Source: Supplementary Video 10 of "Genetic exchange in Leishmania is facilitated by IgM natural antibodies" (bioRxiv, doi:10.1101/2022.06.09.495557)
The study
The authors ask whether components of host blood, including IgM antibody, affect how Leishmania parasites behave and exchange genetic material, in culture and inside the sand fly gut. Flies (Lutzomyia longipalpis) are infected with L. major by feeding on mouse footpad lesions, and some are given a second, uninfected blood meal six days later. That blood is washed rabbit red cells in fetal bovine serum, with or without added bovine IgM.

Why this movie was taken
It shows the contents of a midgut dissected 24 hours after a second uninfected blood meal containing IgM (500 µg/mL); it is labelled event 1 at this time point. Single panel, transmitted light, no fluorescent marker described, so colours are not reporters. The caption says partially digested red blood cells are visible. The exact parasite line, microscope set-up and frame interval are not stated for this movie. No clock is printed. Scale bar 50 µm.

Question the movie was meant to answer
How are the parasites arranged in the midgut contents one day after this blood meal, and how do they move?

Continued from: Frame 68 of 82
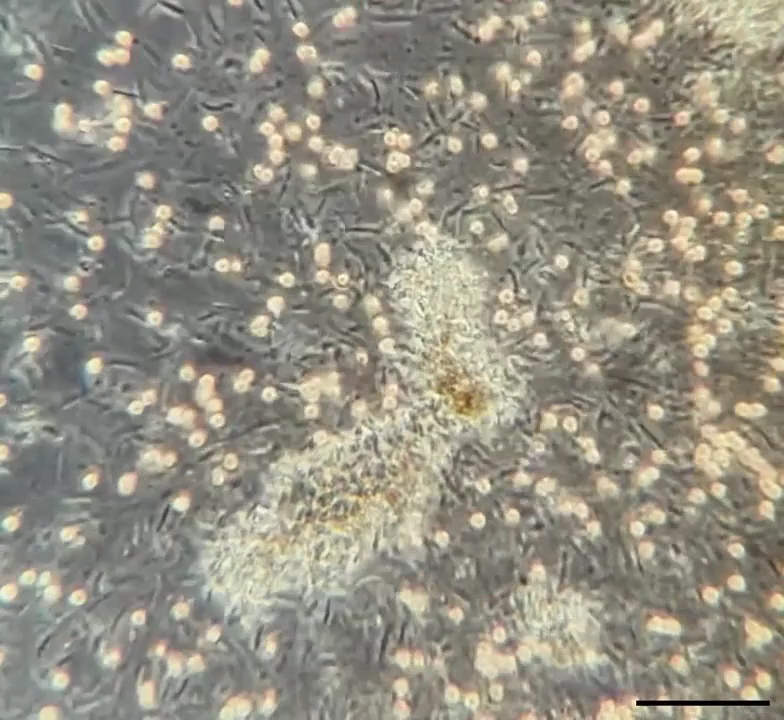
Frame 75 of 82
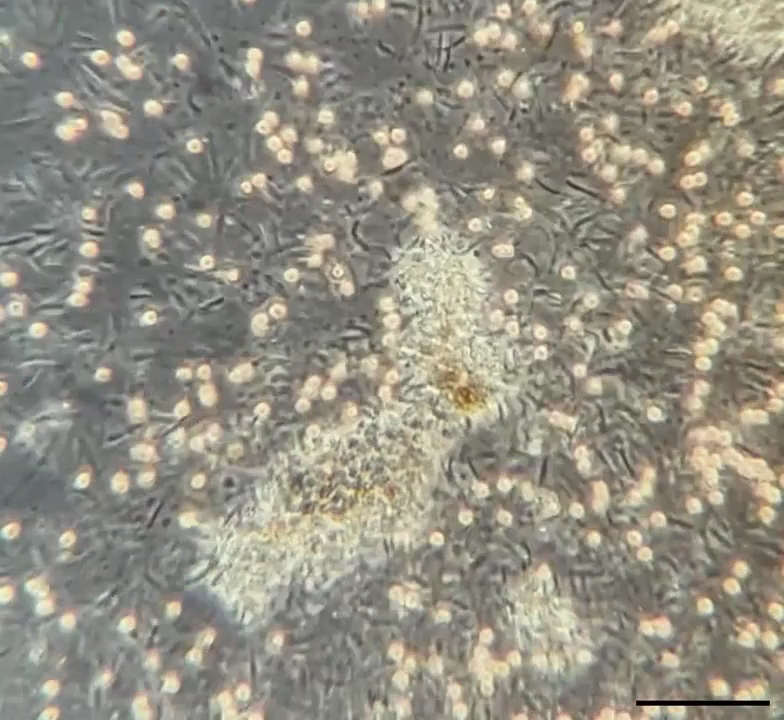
The swimmers and the fluid they stir now separate one pair of red cells while bringing another together, so contact between these cells remains reversible. On the cell-sparse side, a touching pair, probably the one that turned earlier, opens from about 5 to 12 µm. Most of this happens in one step midway through, which fits a brief push or small eddy and argues against the lasting adhesion I left open. About 50 µm away, two others close steadily from roughly 11 to 6 µm, suggesting slower local convergence, while a red cell between the two pairs shifts only about 2 µm. The shared drift has nearly stopped on this side, though it continues elsewhere.

Slender parasites form a curved, swirling array midway that soon vanishes, and a fan-like one appears elsewhere at the end. Both are probably passing swimmers.

The large masses persist and the brown deposit stays within about 2 µm. The small mass shifts about 4 µm and more of the edge mass comes into view, as expected of clumps carried by the fluid. The lower mass's interior looks coarser and the upper mass's lower flank less fringed, but focus could explain both, so neither shows restructuring or shedding.

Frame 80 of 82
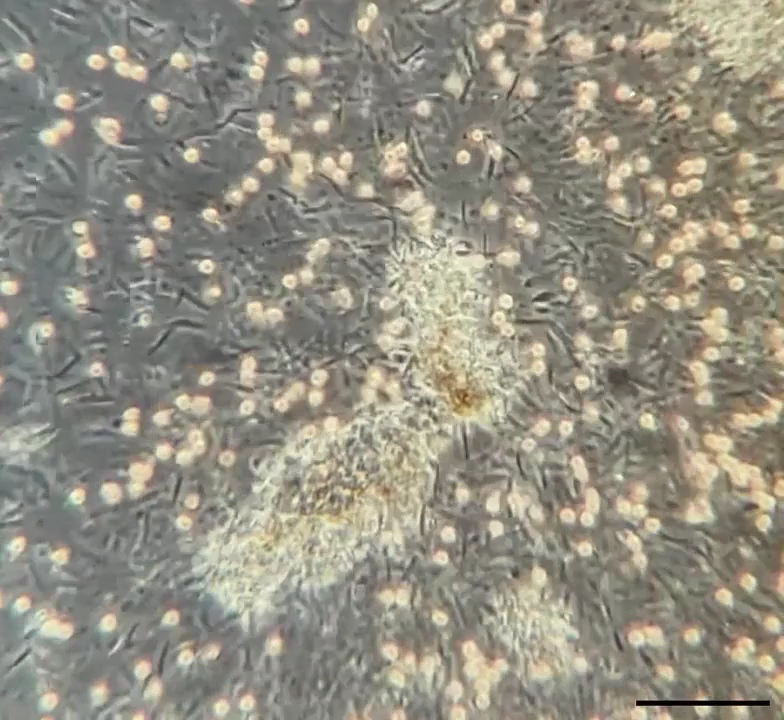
The shared drift picks up again, carrying more than nine in ten red cells the same way by a typical 3 µm, and the swimmers add local turns and convergence to it. On the cell-sparse side, one red cell swings about 45° around a neighbour that moves only some 2 µm, while their centres stay about 10 µm apart, as in the earlier small-scale rotation. Another pair closes from roughly 13 to 8 µm, mostly early, then holds. Between them and the upper mass, three red cells draw into a loose row as a 20 µm gap shrinks to about 11 µm; this shows convergence, not IgM binding. The fan-like array of parasites soon loses its form, consistent with passing swimmers.

The large masses stay coherent, and the brown deposit moves about 2 µm. The lower mass's interior looks finer again, favouring focus for its earlier coarseness. The small mass shifts another 2 to 4 µm without breaking up, in step with the red cells around it, and the edge mass also advances, so both are probably free clumps carried by the fluid while the large masses are held. Cohesive masses and free swimmers therefore still coexist, but what binds the masses remains unresolved.

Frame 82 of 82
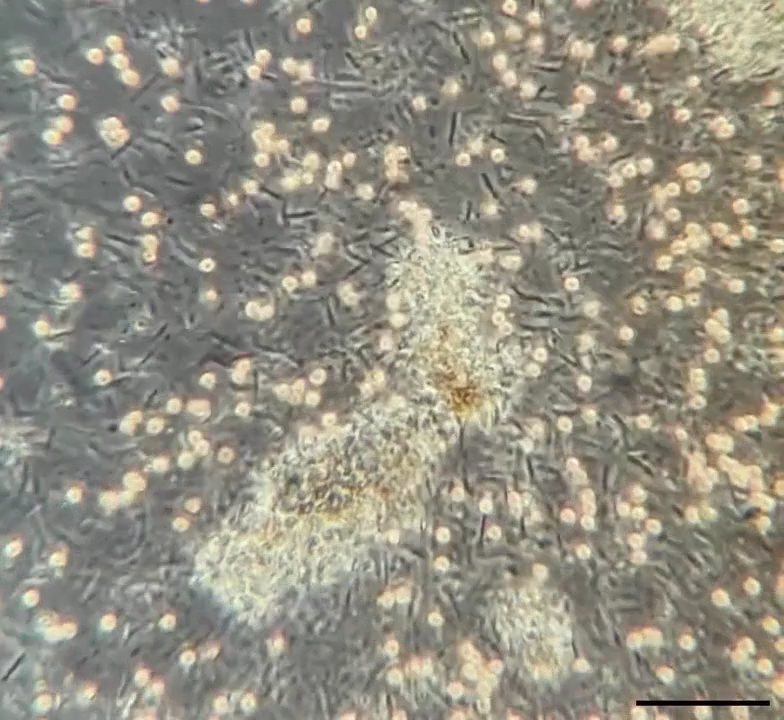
The swimmers keep up the same local stirring to the end of the movie, with little net drift over these last frames. On the cell-sparse side, one red cell moves about 5 µm toward a nearly still neighbour, mostly in the first step, and their gap falls from roughly 13 to 9 µm. Closer to the upper mass, another pair closes steadily from about 8 to 4 µm and overlaps in view, which need not be adhesion. The loose row of red cells keeps its form, but two frames cannot show that it is bound. Looping tangles of parasites appear beside the upper mass and give way to separate bars and chevrons, as passing swimmers would.

The large masses and brown deposit hold within about 2 µm. The small mass ends nearly 30 µm from where it began, about as far as typical red cells have drifted and in the same direction, so it moved as a free clump. The edge mass, out of view at the start, now reaches some 25 µm into the field and has the same grainy texture. The contents thus combine fast free swimmers with lasting masses whose surfaces are probably rich in promastigotes. Whether IgM binds these masses, or genetic exchange happens inside them, cannot be judged here without an IgM-free comparison and genetic markers.

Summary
Leishmania promastigotes share the midgut contents with intact red cells 24 hours after the IgM-containing meal. They occur both as free swimmers and, probably, packed into cohesive masses. No clock or frame interval is given, so times are frame numbers. Two kinds of motion act on everything loose. A slow shared drift carries nearly all red cells that can be followed for long the same way, typically about 26 µm over the movie; it nearly pauses in frames 13-20 and is strongest in 56-62 and 75-80. On top of it, red cells are parted (35-40), rotated (56-62) and brought together (80-82) by local pushes and small eddies, probably made by the swimmers' flagella. The swimmers themselves change position and angle too quickly to follow. Their tangles form and dissolve (25-30, 45-50, 75-80).

The two large masses keep their form within this flow and move no more than about 4 µm. The small mass travels about 28 µm between frames 1 and 82 while staying coherent, as far as the red cells and in the same direction. Another mass, out of view at first, drifts in from the field edge from about frame 40. Cohesion therefore does not depend on being held in place.

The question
The movie answers this partly. The parasites are arranged as many separate promastigotes around dense, coherent masses whose edges bear slender, often outward-pointing bodies (clearest in frames 1, 25, 62 and 82). The authors' caption calls the central masses fully formed mating clumps. The free parasites move vigorously and in varied directions, shown by their changing positions in frames 1-8. Red cells also scatter about the drift by about 2.7 µm per six frames, against about 0.5 µm in the study's movie of a midgut 30 minutes after such a meal, where parasites are few and no large mass is seen. The frame intervals are unknown, so this comparison is only suggestive.

Beating inside the masses, attachment by a particular end, and joining or leaving are not resolved. Two other 24-hour movies are captioned as showing clumps fusing; here the two large masses neither merge nor part. Nor can this movie show that IgM causes the clumping, or that genetic exchange occurs. It is one fly without an IgM-free comparison.

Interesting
1. The small mass drifts with the red cells while the large ones stay put (frames 1, 40, 62, 82). The large masses may stick to glass or gut remnants; the small one is probably a free clump. I am confident of the movement, not of what anchors the large ones. Gentle flow and focal stacks could test anchoring.

2. Few red cells lie recognisably inside the masses, while brown residue is concentrated in the two large ones. Parasites may gather around digestion residue or exclude red cells, or lysed cells may be trapped there. The residue could also be what weighs down or anchors the large masses. The pattern is fairly clear, the explanation uncertain. Haem staining with labelled parasites and red cells, followed from the start of the meal, could separate these.

3. Swimmers repeatedly form star-like or fan-like arrays that vanish (frames 45, 62, 75-80). These could be brief adhesions or chance crossings; I favour crossings. In the 30-minute movie, arrows mark somewhat similar small star-shaped groups as forming clumps, so brief adhesion stays open. High-speed imaging of sparsely labelled parasites, with and without IgM, could measure contact times and show which ends meet.

